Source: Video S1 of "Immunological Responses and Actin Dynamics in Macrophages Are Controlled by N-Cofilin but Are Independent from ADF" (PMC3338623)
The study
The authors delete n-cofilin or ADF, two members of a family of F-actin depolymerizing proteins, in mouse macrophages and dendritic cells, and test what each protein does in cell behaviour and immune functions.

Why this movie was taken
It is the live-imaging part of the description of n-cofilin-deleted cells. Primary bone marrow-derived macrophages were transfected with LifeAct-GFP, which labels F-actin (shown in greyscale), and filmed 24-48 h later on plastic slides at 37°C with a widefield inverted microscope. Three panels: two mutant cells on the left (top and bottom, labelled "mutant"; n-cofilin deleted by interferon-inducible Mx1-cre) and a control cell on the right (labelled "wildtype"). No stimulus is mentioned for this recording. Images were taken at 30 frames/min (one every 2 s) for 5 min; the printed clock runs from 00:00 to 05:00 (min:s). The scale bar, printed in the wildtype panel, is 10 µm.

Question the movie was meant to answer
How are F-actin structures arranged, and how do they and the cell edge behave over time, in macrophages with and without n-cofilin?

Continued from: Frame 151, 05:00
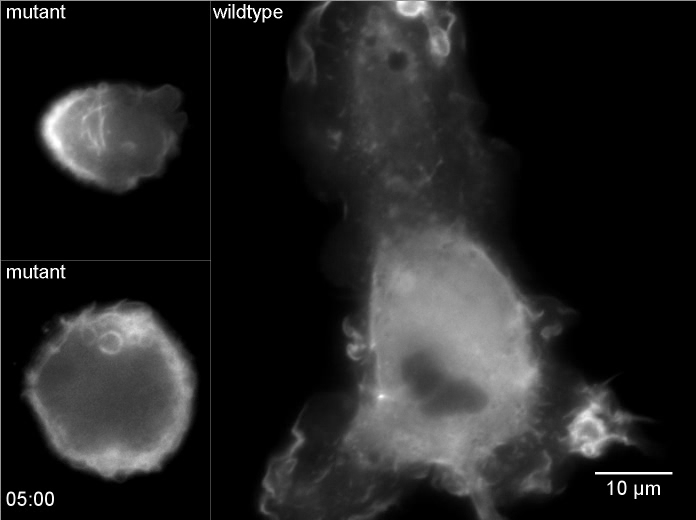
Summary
Macrophages push out membrane by polymerizing F-actin beneath it, and must dismantle old filaments to supply monomers for more. The spread, elongated control macrophage ran this cycle throughout. It spread faint sheets, gave their edges F-actin borders, folded them into ruffles or cups, and cleared them, often within tens of seconds. Its large marginal cup formed around 01:56-02:04, filled by 02:32 and was almost gone by 03:00. A flank ruffle, dense at 03:40, was only spots by 04:14, while sheets spread along the lamella and among the rear spikes. Inside the lamella's end, two vacuoles probably fused at about 00:10. The product gained and lost an F-actin coat twice, peaking near 00:32 and 01:04, then shrank slowly from just over 3 µm to about 2.5 µm, as a macropinosome would.

Both n-cofilin-deleted cells stayed compact. One kept its F-actin crescent, held and reshaped an inner loop from about 01:28, built and lost a small ring between about 03:34 and 04:14, and put out small lobes by 04:52. The rounder one kept a ragged cortical band and a ring about 2.6 µm wide, clear from 00:46, while smaller rings came and went.

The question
The movie answers much of it for these cells. The control arranges F-actin in narrow, changing ruffles and cups around a broad lamella, and its edge extends and folds back continually (01:28, 02:20, 03:40, 05:00). The mutants hold F-actin in a thick crescent or cortical band, with long-lived inner loops or rings. Their edges make only short projections or small lobes, and neither spreads a broad sheet (compare 00:00 with 05:00). Measured over the movie, the control's fine F-actin pattern barely resembles itself after 20 s (correlation about 0.3, against 0.8-0.9 in the mutants), and its edge moves about 0.3 µm per 10 s, against about 0.1 µm. Remodelling is therefore slower and more local, but not abolished. In the study's longer phase-contrast recordings, two mutant cells also stay compact and nearly in place, with short projections, while many control cells spread and crawl. Few cells, unequal starting shapes and thicknesses, and unequal probe levels prevent a general conclusion. LifeAct brightness does not measure filament turnover, and LifeAct competes with cofilin for F-actin (PMC7717565), so slow disassembly remains an inference.

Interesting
1. The control's probable vacuole fusion was followed within seconds by an F-actin coat that came and went twice, about 30 s apart. This resembles the repeated actin flashes on macrophage phagosomes (PMC2920849). Fusion may trigger the first pulse. Confidence is good for the pulses, moderate for fusion and low for cause. A membrane marker with fluid dextran would test it.

2. The rounder mutant held one ring for over four minutes at constant width, whereas each coat on the control's vacuole, similar in size, was mostly shed within about half a minute, and most control surface rings collapsed or opened within tens of seconds. The ring may be a coated vacuole or stalled cup that needs n-cofilin to clear. Smaller mutant rings did disappear, one in about 40 s, so the block is not general. Persistence is clear; cause is uncertain. Photobleaching GFP-actin in the ring, with fluid dextran and n-cofilin rescue, would test this.

3. The control's marginal cup and flank ring filled with F-actin and vanished without leaving a visible vacuole. Many cups may be abortive, perhaps serving surface sampling. Confidence is moderate, since small vacuoles could be missed. Dextran uptake with fast confocal imaging would show how many seal.

4. The crescent-bearing mutant became slightly more elongated (length to width from about 1.2 to 1.35) and put out lobes opposite its crescent by 05:00. The crescent may be contractile, favouring bleb-like protrusion at the weaker cortex, although its own edge moved outward by almost 1 µm, not inward. Confidence is low, from one cell. Myosin II imaging, blebbistatin and a membrane marker would test this.

